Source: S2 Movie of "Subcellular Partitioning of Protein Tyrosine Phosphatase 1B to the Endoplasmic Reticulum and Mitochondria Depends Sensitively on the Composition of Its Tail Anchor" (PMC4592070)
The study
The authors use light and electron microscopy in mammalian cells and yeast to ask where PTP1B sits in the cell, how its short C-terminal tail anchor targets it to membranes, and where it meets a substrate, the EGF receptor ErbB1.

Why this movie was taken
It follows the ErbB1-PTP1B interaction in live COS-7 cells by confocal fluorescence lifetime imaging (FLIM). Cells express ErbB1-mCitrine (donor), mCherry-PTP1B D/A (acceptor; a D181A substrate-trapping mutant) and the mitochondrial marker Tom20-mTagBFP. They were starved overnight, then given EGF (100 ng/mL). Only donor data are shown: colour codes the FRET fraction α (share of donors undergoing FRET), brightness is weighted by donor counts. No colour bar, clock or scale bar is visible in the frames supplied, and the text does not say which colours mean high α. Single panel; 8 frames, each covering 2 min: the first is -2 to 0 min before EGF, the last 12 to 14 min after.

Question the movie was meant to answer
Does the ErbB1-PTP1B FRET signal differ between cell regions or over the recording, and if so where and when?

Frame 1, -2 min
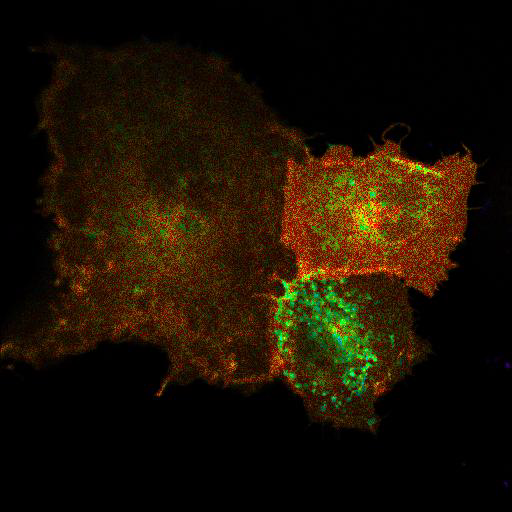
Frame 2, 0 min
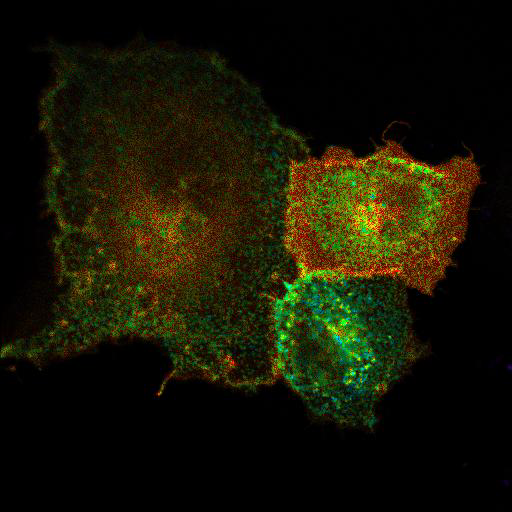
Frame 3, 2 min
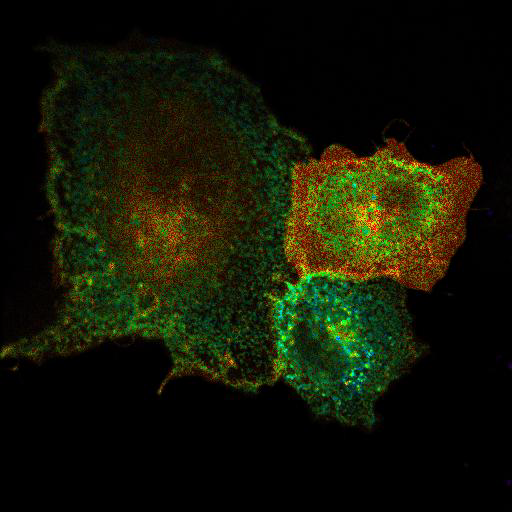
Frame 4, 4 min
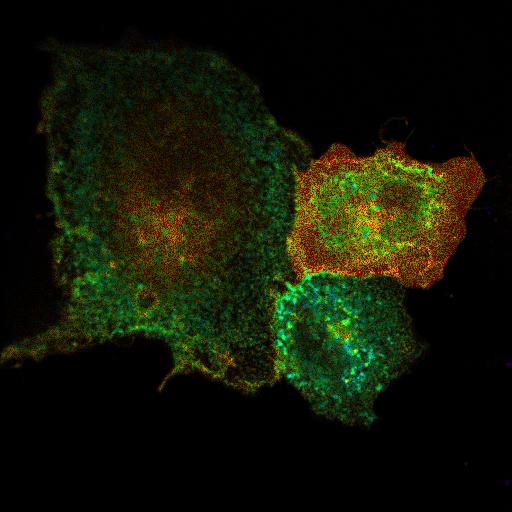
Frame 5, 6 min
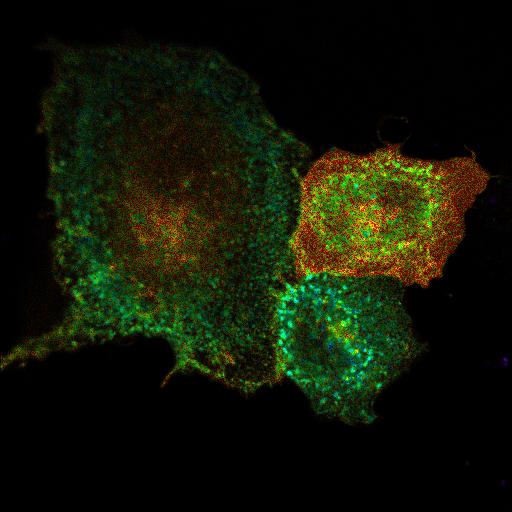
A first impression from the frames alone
Receptor puncta already engaged with the PTP1B trap in one starved cell, then shifted further by EGF. Seen: before EGF the smallest cell holds many bright puncta with a clearly different alpha from its own surface, while the two larger cells show only weak patches of this kind. From 0 min the puncta go beyond that value. Known: D181A traps phosphotyrosine, so FRET without ligand suggests basal phosphorylation on membranes ER-bound PTP1B can reach. Inference: a recycling pool may be phosphorylated and policed without ligand, and the two-step alpha suggests the trap was not saturated. Overexpression or a high acceptor level in this cell could produce the same picture.

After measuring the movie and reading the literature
Receptor held by phosphatase trap before EGF
In one of three starved cells, spots rich in EGF receptor already show strong contact with a trapping form of the phosphatase PTP1B before EGF is added, and EGF raises this modestly in the spots but strongly in the rest of that cell; the paper itself reports such basal contact, and this cell has the brightest spots of trap signal.

The EGF receptor is thought to meet PTP1B, a phosphatase anchored on internal membranes, mainly after uptake. The first reader saw that in one starved cell the receptor spots already touch a trapping mutant of PTP1B before EGF, and that EGF pushes them further.

What cannot be tested comes first. Nothing here blocks the receptor kinase, marks endosomes, or gives trap-to-receptor ratios, and the only other movie lacks receptor and FLIM. Cause and compartment are therefore inference.

The sight itself is real, in 1 of 3 cells. The colour bar is in S13 Fig: red is zero FRET fraction, green about half. Before EGF, 37 of 45 puncta in the smallest cell exceed 0.3, against 1 of 7 and 1 of 44 in its neighbours. At equal display brightness the smallest cell reads 0.46 and the right cell 0.19, so brightness does not make the colour. The outer lobes of the same cell sit at 0.16-0.17, so EGF had not yet acted.

The second half is weaker than written. Puncta rise from a median of 0.48 to 0.60, but not clearly in the first two minutes: 24 of 37 fixed positions are higher in frame 2, and 28 of 37 at the end. The sharp early step is elsewhere in the cell, from about 0.16 to 0.42, and the excess of the original positions over their surroundings nearly vanishes.

The best reading is true binding by the trap's catalytic domain, enlarged by a high trap level. This cell has the brightest punctate trap, and a tail-only acceptor gives no comparable signal. Yet trap level is not the whole story: the largest cell has plenty and little basal signal, and cells with bright ER-targeted trap show little before EGF. The unsaturated-trap inference does not follow, because the scale counts bound receptors, not occupied traps.

The finding is not new. The legend for these very cells reports basal interaction 'of varying strength' that increases after EGF, and the text places it at mitochondria before and after EGF. S12 shows basal phosphotyrosine-probe signal at mitochondria, though the authors saw no receptor concentrated there. The recycling-pool idea was published in 2015 with the same receptor and trap in COS-7, with 63% Rab11a coincidence in 20 cells. Only per-punctum numbers for one cell, and the identity of its membranes, are left.

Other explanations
These overlap; probabilities are not exclusive. 1) Trap and receptor overexpression enlarges a rare basal complex: about 60% as a major contributor. For: brightest acceptor. Against: largest cell and S15, above. Test: acceptor/donor ratio per cell, not possible from the files. 2) Perinuclear recycling pool, spontaneously phosphorylated: about 45%. For: PMC4716840, Rab11a overlap. Against: no marker here, puncta also at the rim. 3) Mitochondria-adjacent membrane, the authors' reading: about 25%. For: S13, OMM trap in S15, basal PTB-mCherry at mitochondria in S12. Against: the S13 arrows mark the right cell; the authors saw no ErbB1 concentrated at mitochondria; Tom20 could not be registered to puncta. 4) Newly made receptor in ER/Golgi: about 15%. For: central strip 0.40 before EGF. Against: it ends at 0.48 while puncta reach 0.60. 5) Autofluorescence or lysosomal lifetime shortening: about 5%. For: isolated low-lifetime spots in donor-only cells, and a few green spots are visible there. Against: dozens of puncta in one cell only. 6) Early EGF in frame 1: about 4%. Against: outer lobes of the same cell still 0.16-0.17. 7) Brightness or display artefact: under 3%, refuted by brightness matching.

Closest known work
PMC4592070 (source, opened): same cells; basal interaction stated and plotted. Nearest other: PMC4716840 (eLife 2015, passages opened): same EGFR-mCitrine / mCherry-PTP1B-D181A FLIM-FRET in COS-7; interacting fraction only perinuclear, 63 +/- 29% coincident with BFP-Rab11a (n=20 cells), and spontaneously phosphorylated EGFR dephosphorylated near the recycling endosome. It supplies the recycling-pool idea with a marker; differs in having no dense rim puncta described in the passages read. PMC4560775 (passages opened): EphA2 with the same trap, perinuclear and at cell-cell contacts. PMC3360045 (passages opened): PTP1B D/A gathers at cell-cell contacts in COS-7 with EGFR-GFP without EGF; localisation, not receptor puncta. PMC4906250, PMC10022742 (abstracts only): PTP1B meets EGFR at ER-endosome contacts. Left as new: only the per-punctum numbers for one cell.

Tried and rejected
Brightness-driven hue: rejected by matched brightness. Neighbour-cell edge contamination: removing 8 pixels of edge keeps 35 of 37. Detection threshold: three tested, same basal contrast. Early EGF: rejected by the outer lobes in frame 1. Repeated frames: rejected. S1 Movie as control: unusable. Registering acceptor or Tom20 to puncta: no figure file found in the sandbox, so by eye only. A check gave no output and was rerun as a check. A first, looser outline of the right cell gave 19 puncta at 0.151; the tighter one gave 7 at 0.135.

